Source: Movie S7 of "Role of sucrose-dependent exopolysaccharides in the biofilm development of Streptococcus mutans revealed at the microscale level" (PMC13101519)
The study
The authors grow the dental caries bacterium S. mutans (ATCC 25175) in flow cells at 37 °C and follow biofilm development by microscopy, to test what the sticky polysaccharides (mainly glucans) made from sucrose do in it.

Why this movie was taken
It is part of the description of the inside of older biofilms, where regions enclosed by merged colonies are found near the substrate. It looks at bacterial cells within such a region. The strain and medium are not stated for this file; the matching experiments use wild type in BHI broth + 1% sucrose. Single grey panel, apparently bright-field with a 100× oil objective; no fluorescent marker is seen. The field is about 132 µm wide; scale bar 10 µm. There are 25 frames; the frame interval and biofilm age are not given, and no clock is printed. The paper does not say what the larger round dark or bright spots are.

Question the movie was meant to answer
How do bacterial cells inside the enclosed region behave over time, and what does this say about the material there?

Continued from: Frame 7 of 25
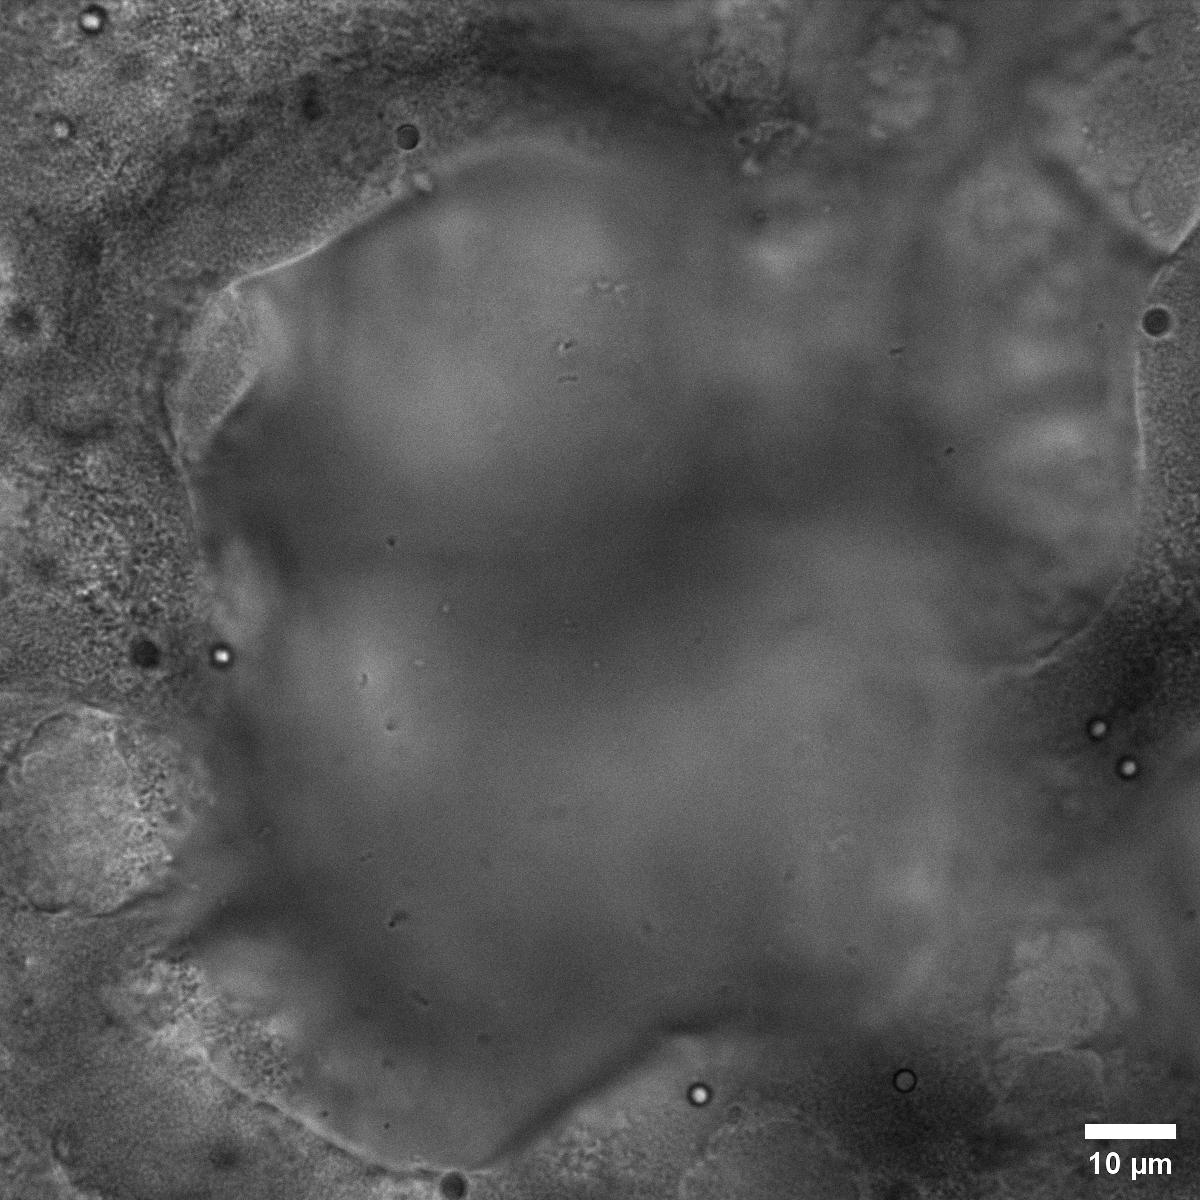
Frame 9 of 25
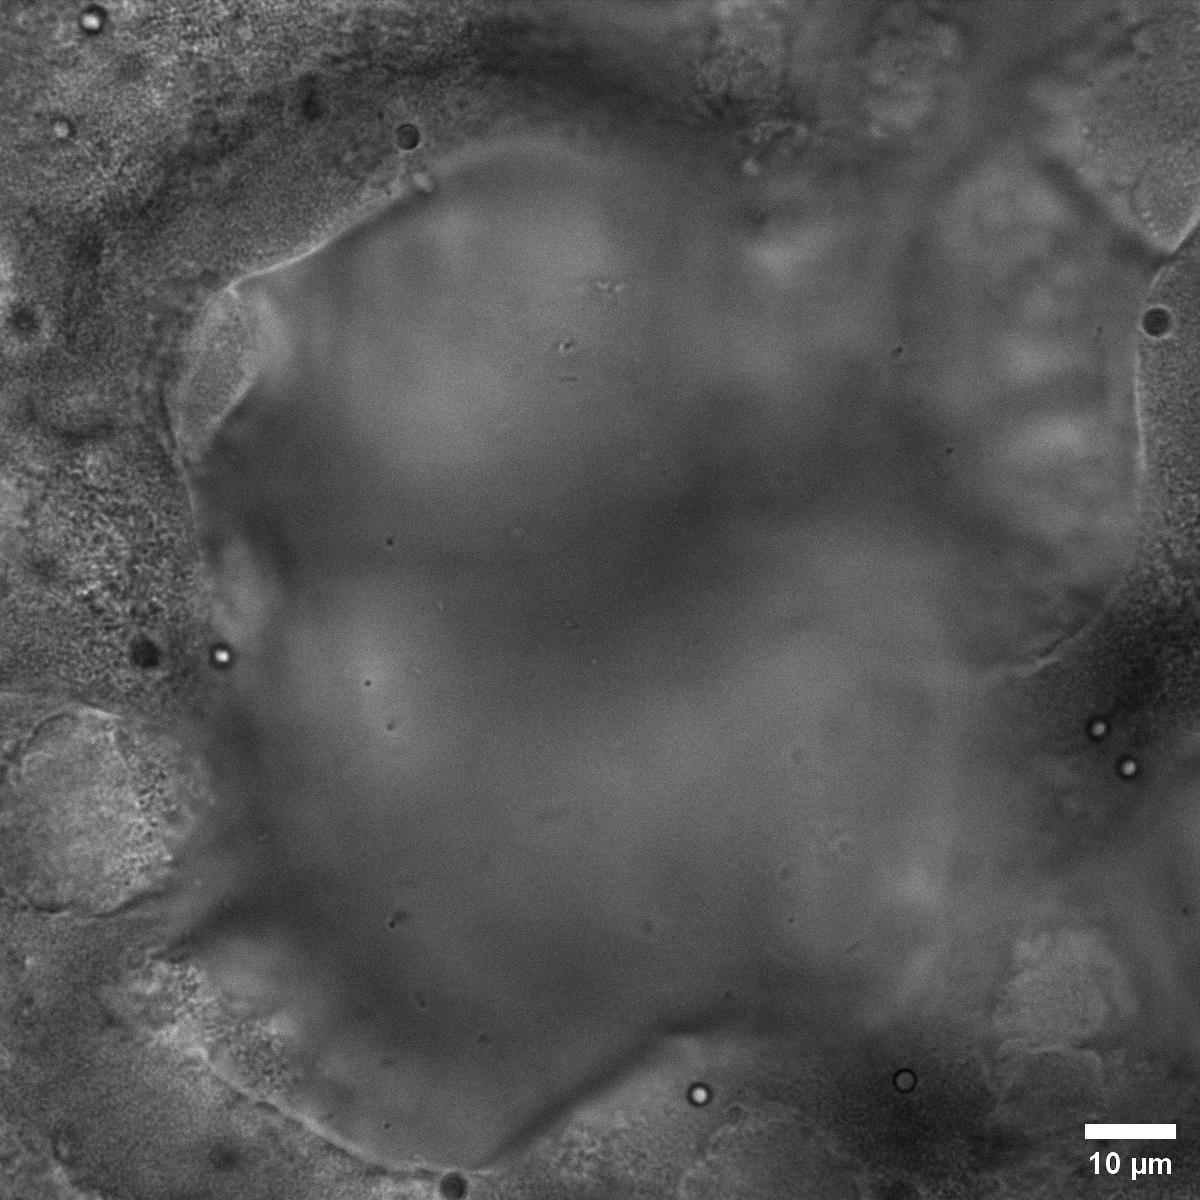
The cocci in the pocket are still rocking and bobbing, and neighbours are moving independently. In the left half, the steep elongated pair has become a compact dark dot about 0.5–0.6 µm away, most simply by tipping upright, while a faint cell above it has shifted a similar distance in nearly the opposite direction. That argues against a shared current there. In the upper right of the pocket, a slim level rod has become a shorter, thicker oblique body on nearly the same spot, probably a pair turning and tipping partly out of the focal plane.

Exchange with the focal plane also continues: a cell in the lower right that had gone has sharpened into view again, and the cell right of centre has almost gone, while the row beneath the upper pair remains visible.

Rotation, depth changes and sideways steps are now seen in the same cells, so they are suspended rather than attached. That fits Brownian motion in a fluid; eight intervals are too few to exclude a loose gel. No cell has clearly divided.

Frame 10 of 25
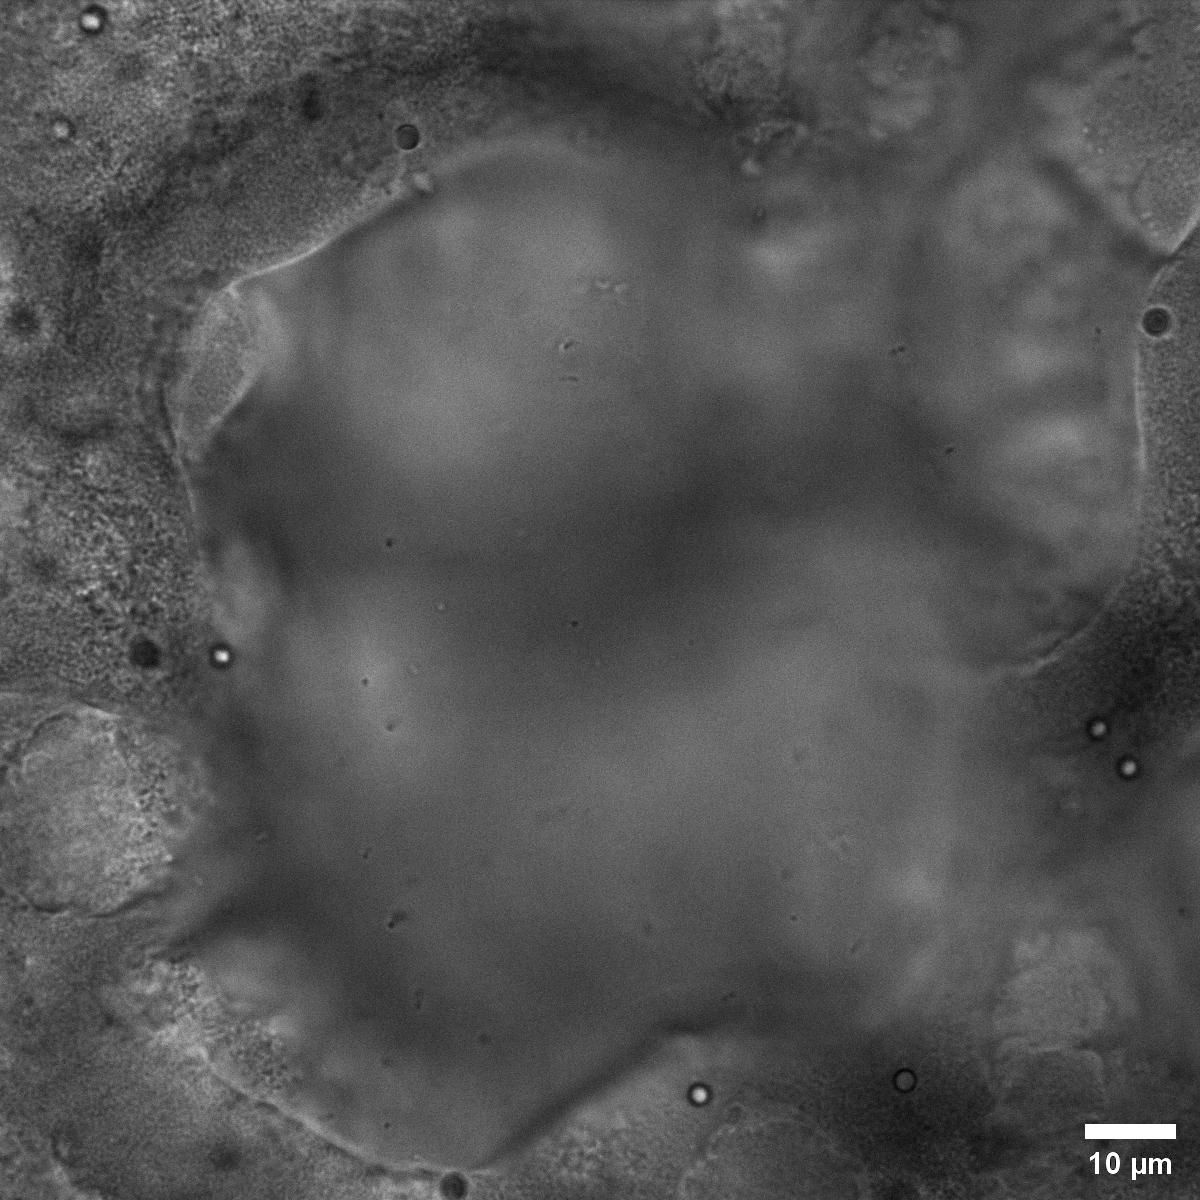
The cocci in the pocket keep turning and bobbing, and one shape change has now reversed. In the upper right of the pocket, the cell that had thickened and shortened is again a two-lobed body on the same spot, which supports a pair tipping and returning rather than dividing. Near the centre, a faint oval cell has become a compact dark dot about 0.3 µm away, probably by rotating, moving in depth, or both. The row beneath the upper pair is still there.

Steps within this interval are small: the isolated coccus in the left half and the cells below it shift by roughly 0.1–0.2 µm. Yet steps are adding up, for the isolated coccus and a faint cell below it now lie nearly 1 µm from where they started.

That growing distance is the pattern expected of diffusion in a fluid, whereas cells tightly caged or tethered would return to a fixed centre. A gel with cages wider than a micrometre would not yet be excluded.

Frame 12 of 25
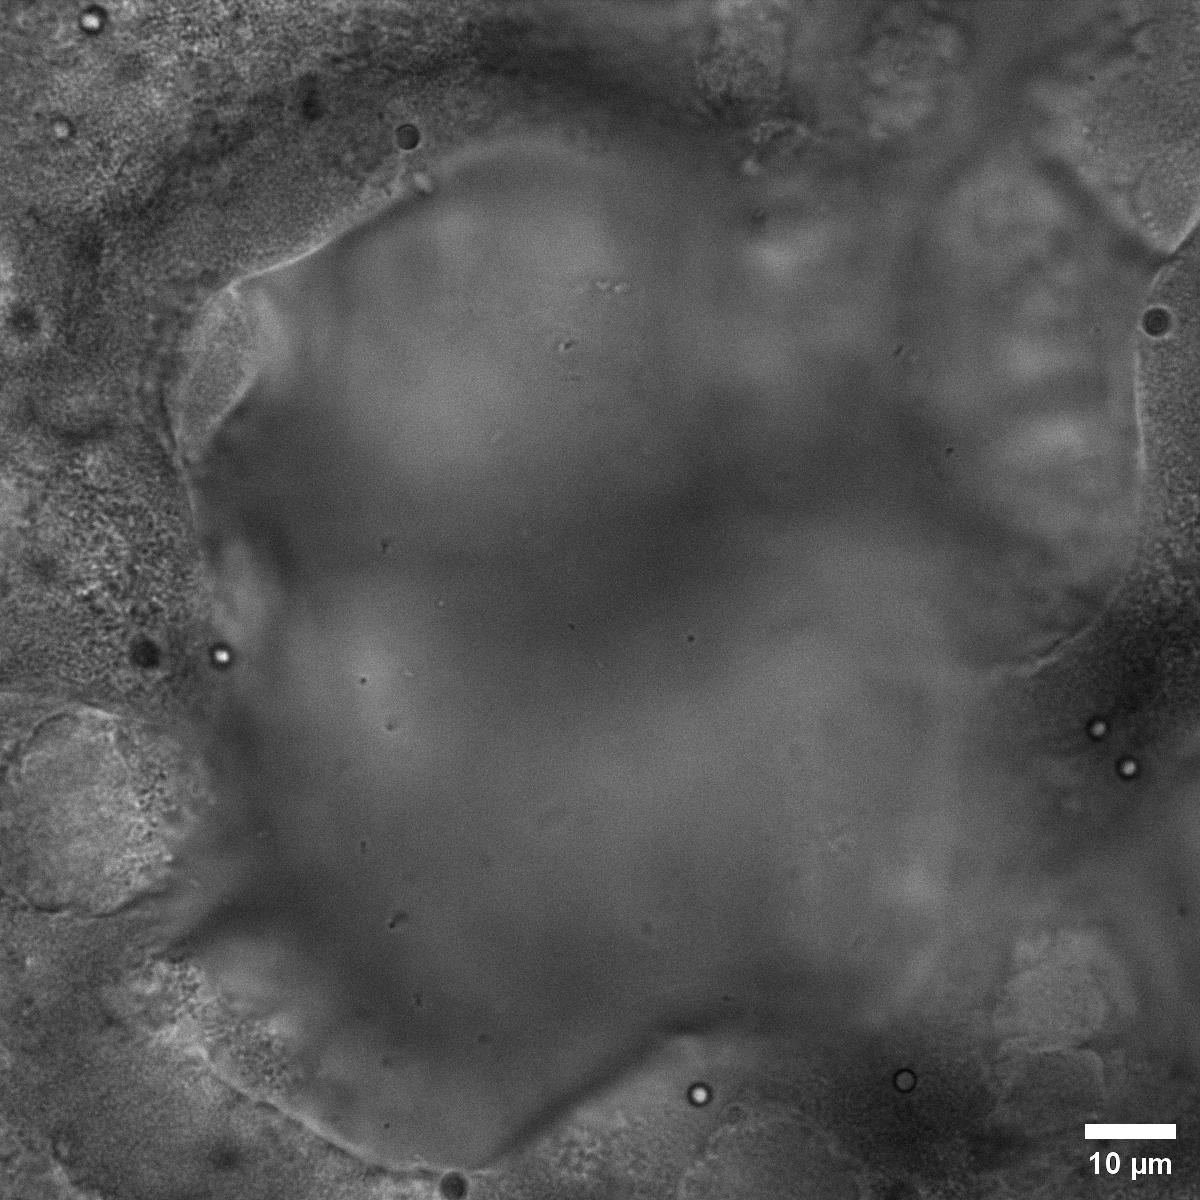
The cocci in the pocket continue to reorient and move in depth while wandering. In the upper right of the pocket, the two-lobed cell has swung further from level to oblique. A faint cell just right of centre has sharpened into a dark dot and stayed visible for two frames, while a dark speck in the lower right has faded and the row beneath the upper pair is dimming. These opposite focus changes, with the colony margins steady, point to individual cells bobbing.

The largest step is by a small elongated body above the cluster near the lower-left wall, which moved about 0.9 µm within one interval, roughly along its long axis; its neighbours moved by less. A rod-like pair meets least drag along its own axis, so such a step is expected of Brownian motion, but a single step proves nothing.

No clear division is seen, and with no flagella in this species the motion is best read as passive and thermal. The fluid's viscosity remains unknown.

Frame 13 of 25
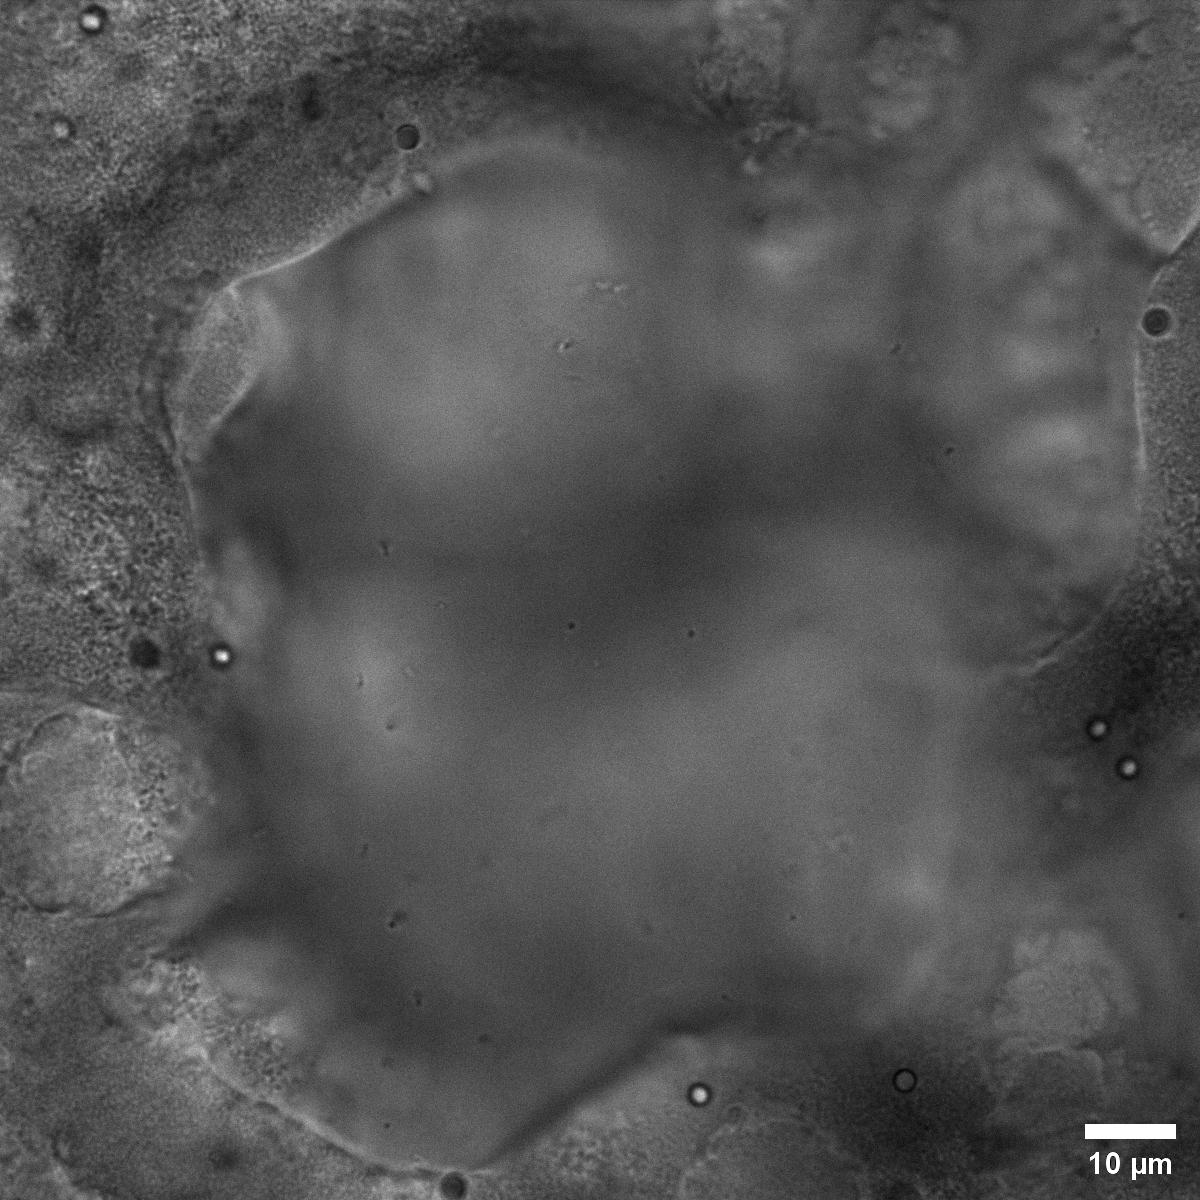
The cocci in the pocket are still turning, bobbing and taking independent steps, and last interval's largest step has partly reversed. The elongated body above the cluster near the lower-left wall has moved back by about 0.3–0.4 µm and tilted, so it was not at the start of directed travel. In the left half, the isolated coccus is still elongated and hardly moved, while its neighbour below has lengthened from a compact dot into a slim steep body, again most simply a pair tipping into the focal plane.

Near the centre, a faint cell has darkened on almost the same spot, as expected if it moved in depth. The dot to its right has shifted about 0.5 µm, and a speck has appeared in the lower right.

Several free cells, including the isolated coccus and the two central ones, now lie 1.1–1.4 µm from where they began. Wandering by random steps that sometimes reverse and still accumulate fits diffusion in a fluid better than cells held in tight cages.

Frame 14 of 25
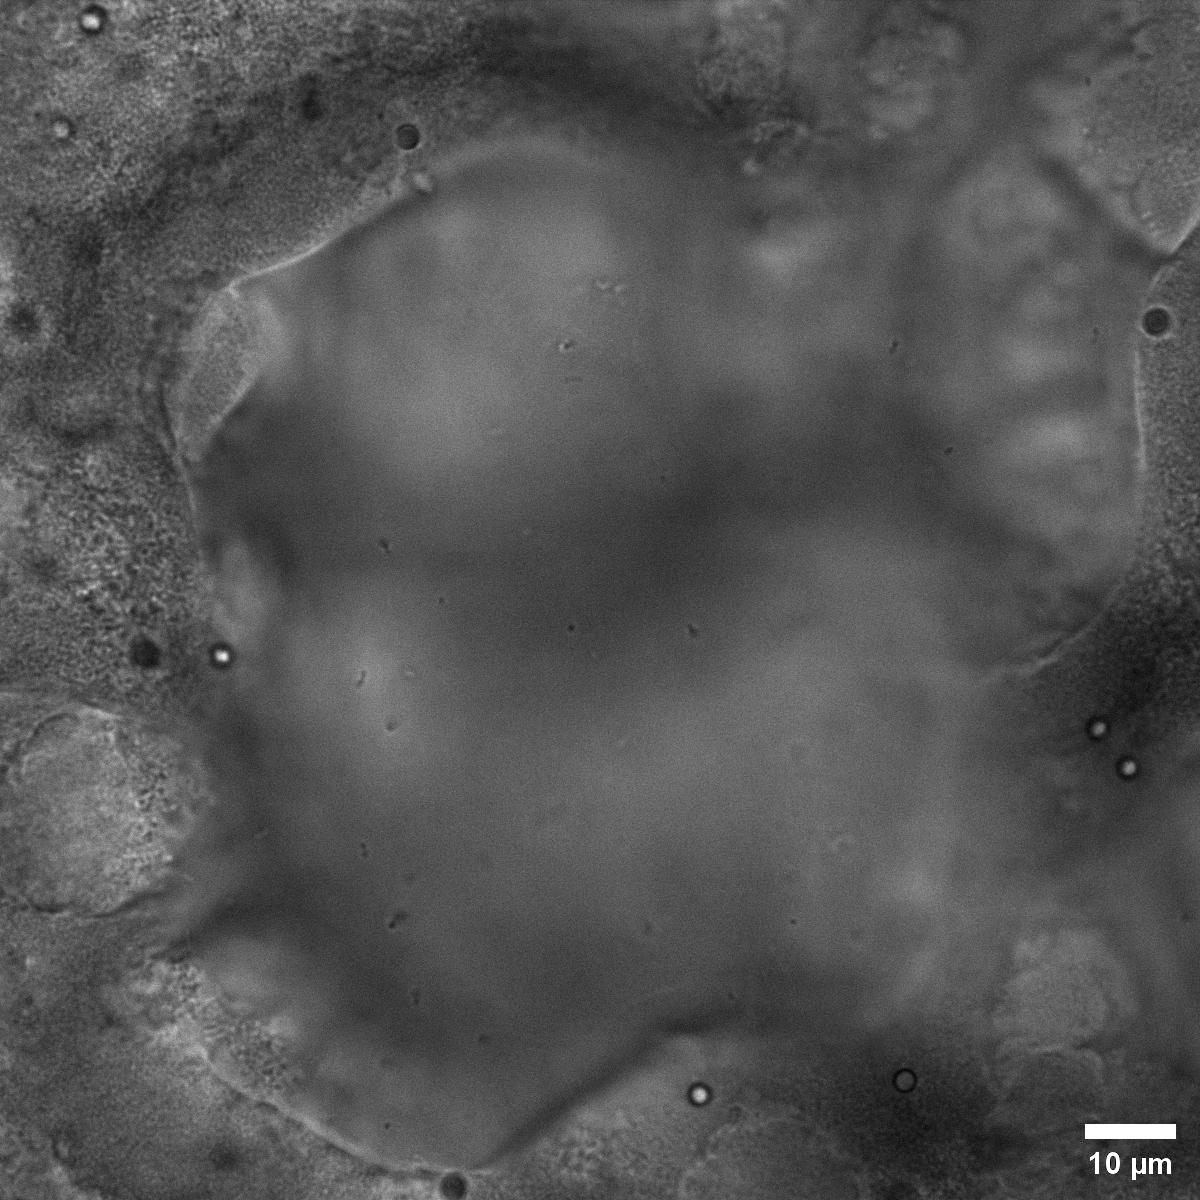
The cocci in the pocket keep rotating and bobbing while stepping independently. The dot just right of centre, which made a 0.5 µm step last interval, has moved only about 0.3 µm more and now looks uneven and elongated, probably a pair tipping toward the focal plane. In the left half, the slim pair has thickened into a clear two-lobed oblique body, and the faint speck above it has become a dark dot about 0.3–0.5 µm away, which fits a cell passing through the plane of focus.

A blurred cell in the lower right has shifted by about 0.8 µm toward the lower wall, while a sharper one below it changed little in appearance. Such unequal steps between neighbours again speak against a shared current.

The sizes and directions vary from cell to cell and from interval to interval, as they would for thermal motion in a fluid; nothing in this interval requires a gel. No division is evident.

